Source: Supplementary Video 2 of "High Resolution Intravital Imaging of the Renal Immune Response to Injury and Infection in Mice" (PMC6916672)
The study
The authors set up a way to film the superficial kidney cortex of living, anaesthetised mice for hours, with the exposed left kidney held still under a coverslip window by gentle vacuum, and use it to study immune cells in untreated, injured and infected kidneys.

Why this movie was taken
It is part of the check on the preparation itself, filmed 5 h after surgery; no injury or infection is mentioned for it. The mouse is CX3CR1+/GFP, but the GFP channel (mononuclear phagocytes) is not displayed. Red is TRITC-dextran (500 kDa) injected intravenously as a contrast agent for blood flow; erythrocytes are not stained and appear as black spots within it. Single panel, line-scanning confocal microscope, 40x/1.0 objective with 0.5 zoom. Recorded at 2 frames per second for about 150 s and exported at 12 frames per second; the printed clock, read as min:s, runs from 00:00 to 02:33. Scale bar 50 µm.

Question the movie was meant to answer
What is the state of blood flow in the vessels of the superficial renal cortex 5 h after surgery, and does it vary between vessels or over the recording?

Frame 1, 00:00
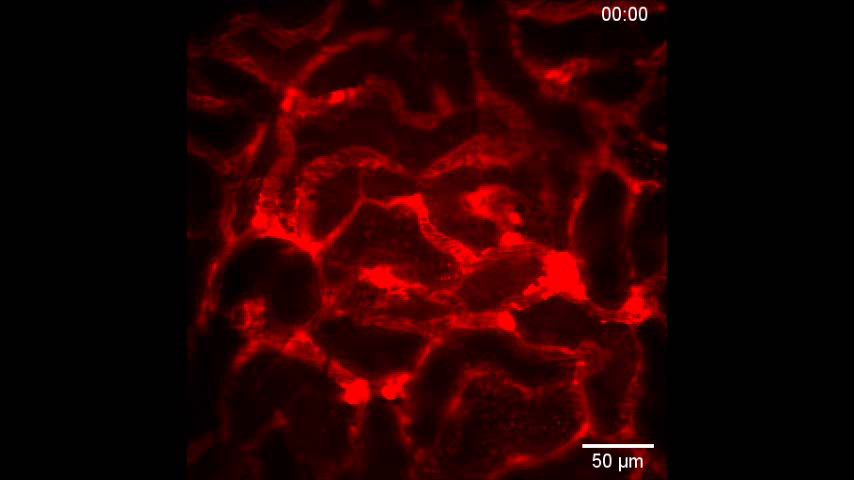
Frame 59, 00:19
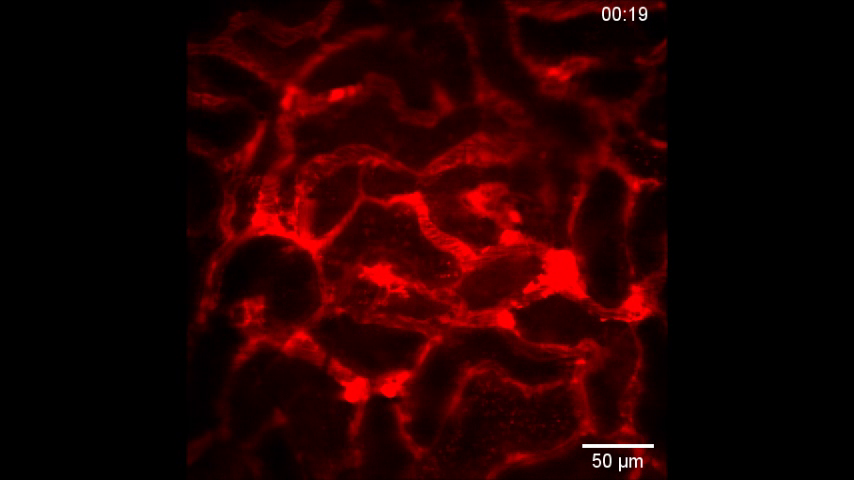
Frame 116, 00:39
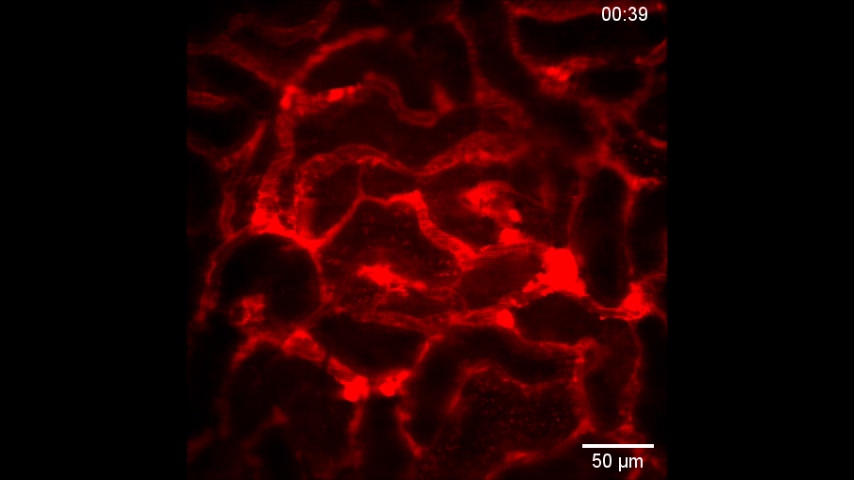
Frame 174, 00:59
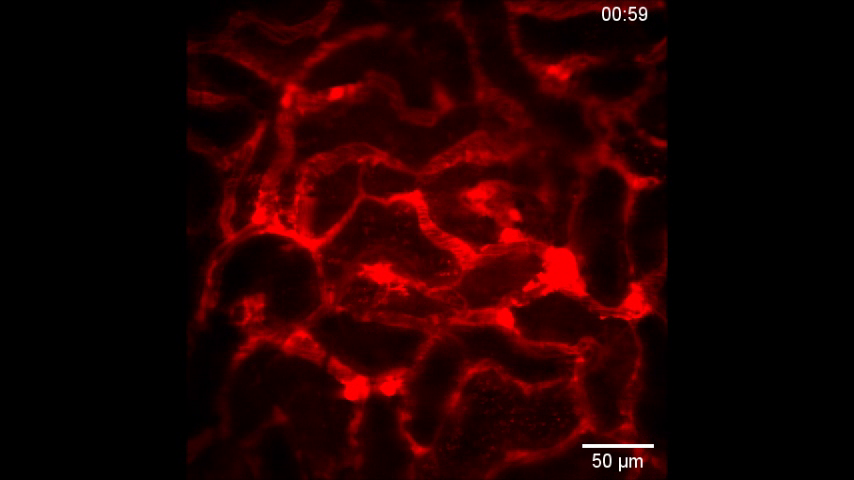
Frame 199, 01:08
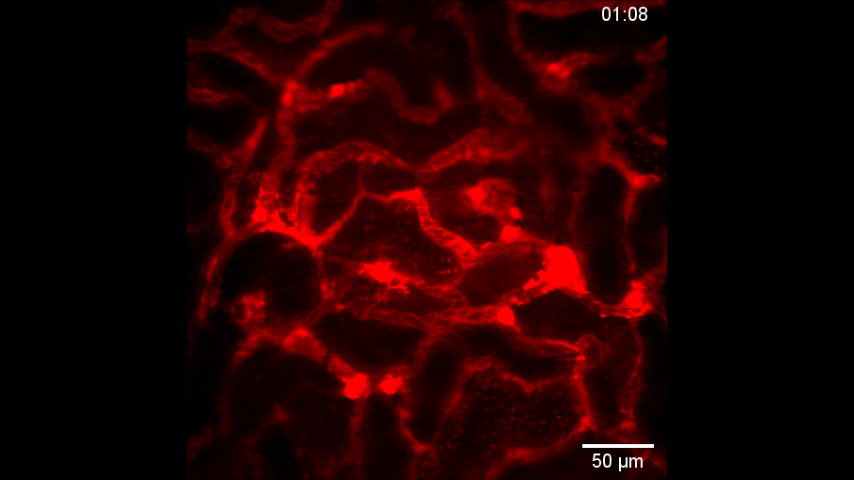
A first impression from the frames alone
A fixed, branched dextran-bright patch may include a tracer-loaded perivascular phagocyte rather than only vessel. Seen: this patch keeps a ragged, branching outline with short side processes through the whole recording, while nearby capillaries change contents from scan to scan. Established: the kidney cortex holds a dense network of stellate CX3CR1+ mononuclear phagocytes, and kidney-resident macrophages can sample material crossing peritubular endothelium. Inference: the fixed branched signal could be dextran taken up by such a cell, or a small interstitial pool shaped by neighbouring cells. A saturated capillary junction seen obliquely is the ordinary alternative.

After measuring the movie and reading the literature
Bright branched kidney patch of unknown identity
In one living mouse kidney, a bright ragged patch has a fine side twig with no sign of passing blood cells, but it is one of 20 saturated spots in the view and nothing in the movie shows whether it is an immune cell, leaked dye, stagnant plasma or a hidden vessel.

The tests that would identify this patch could not be run: the GFP channel is not displayed, the core is clipped, and there is no z-stack or image before tracer. Its identity is therefore open, and what follows concerns one patch in one field.

Plasma here is red and erythrocytes are dark, so perfused capillaries flicker from scan to scan. I compared flicker with that predicted from noise and edge jitter. Four of four capillary stretches near the patch exceed prediction (2.6 to 6.1 fold). Of seven parts of the patch, three do not (twig 0.75, stalk 1.08, upper rim 0.99), one is equivocal (left tip 1.41), and three do (near tail 1.85, far tail 3.46, lower stem 2.13). The patch is thus a composite: a perfused loop and a stem meet a bright core, and a twig 2-3 µm wide shows no erythrocyte traffic. A plasma-only fine vessel is not excluded, and the core cannot be judged.

The outline is not fixed throughout. Area above grey 200 falls from 721 to 465-504 pixels and the twig dims from 220 to about 148. Another bright node falls with it (r=0.82) while the tissue drifts, which suggests focus loss.

Nor is the patch unusual in brightness. It is one of 20 saturated regions, the largest 557 µm2. I did not make the calibrated test on the other 19, and some lie on perfused vessels, so I do not claim that they are stagnant. In Video 12, the only other dextran movie opened, saturated nodes recur but no matching twig was found.

A tracer-loaded phagocyte remains possible because the form resembles the stellate cells of Figures 3 and 5. Against it, weakly, the patch keeps its outline better at about 50 s than 11 of 11 phagocytes in Videos 4 and 6 (0.89 against 0.72-0.88). GFP bleed-through is nearly as likely, since a 505 nm long-pass filter and simultaneous acquisition are listed. I put non-flowing tracer, interstitial or stagnant, at 45%, a hidden perfused junction at 28%, a phagocyte at 13%, bleed-through at 12% and artefact at 2%.

The authors describe intense tracer not displaced by erythrocytes as disturbed flow after leakage or bleeding, but do not mention this patch. Sampling of 20-700 kDa material by kidney macrophages is described in a review; the primary paper could not be opened. Either reading would be a new case of a known kind. Showing the recorded GFP channel beside unsaturated dextran, with a GFP-only control, would settle it.

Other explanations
1) Perfused junction or vertical capillary with flow hidden by clipping, the twig being a separate static feature: about 28%. For: perfused stem and loop meet at the patch, and a saturated stretch beside the winding capillary is just as silent. Against: silent unsaturated twig and upper rim. 2) Tracer-loaded phagocyte (first reader): about 13%. For: ragged stellate form like cells in Figs 3 and 5. Against: at about 50 s the patch IoU is 0.89, above 11 of 11 phagocytes measured in Videos 4 and 6 (0.72-0.88), a weak point because saturation and image quality differ; endocytosed dextran should be vesicular (general knowledge); patch area 141 µm2 saturated or 319 µm2 above grey 200, versus at most 139 µm2 for 20 GFP objects in Video 4 (thresholds not comparable). 3) GFP bleed-through: about 12%. For: CX3CR1+/GFP mouse, simultaneous two-channel acquisition, TRITC filter listed as BP 550-615 or LP 505. Against: filter used here not stated; the same stability and size points apply. 4) Noise or codec artefact: about 2%.

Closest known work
Nearest opened: PMC6916672 (source): intense tracer not displaced by erythrocytes, reported after leakage or bleeding; left as new is only one such-looking patch in the control movie, unproven. PMC11994677 (review, opened): kidney macrophages monitor 20-700 kDa material crossing peritubular endothelium, citing Stamatiades 2016; 500 kDa is within range, so uptake would be of a known kind. PMC4983224 (Stamatiades 2016): not in the open collection, not read. PMC10733632 (opened): dorsal root ganglion macrophages take up i.v. dextrans including 500 kD, in fixed tissue; different organ. PMC12128961 (opened): live kidney flow with 2,000 kDa dextran; no such patch in the passages read. PMC8960422 (opened): macrophage subsets; nothing on dextran in the passages read.

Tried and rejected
Whole-movie CV map: includes focus drift; replaced by second-difference flicker. Uncorrected rim CV of 20 saturated regions: dominated by edges, so it does not prove that the other 19 are quiet. Outline stability: patch exceeds 11 of 11 phagocytes at about 50 s, only weakly against a cell. Red-green overlap in Videos 4 and 6: red is CD31, not dextran. Video 12 flicker: focus changes.

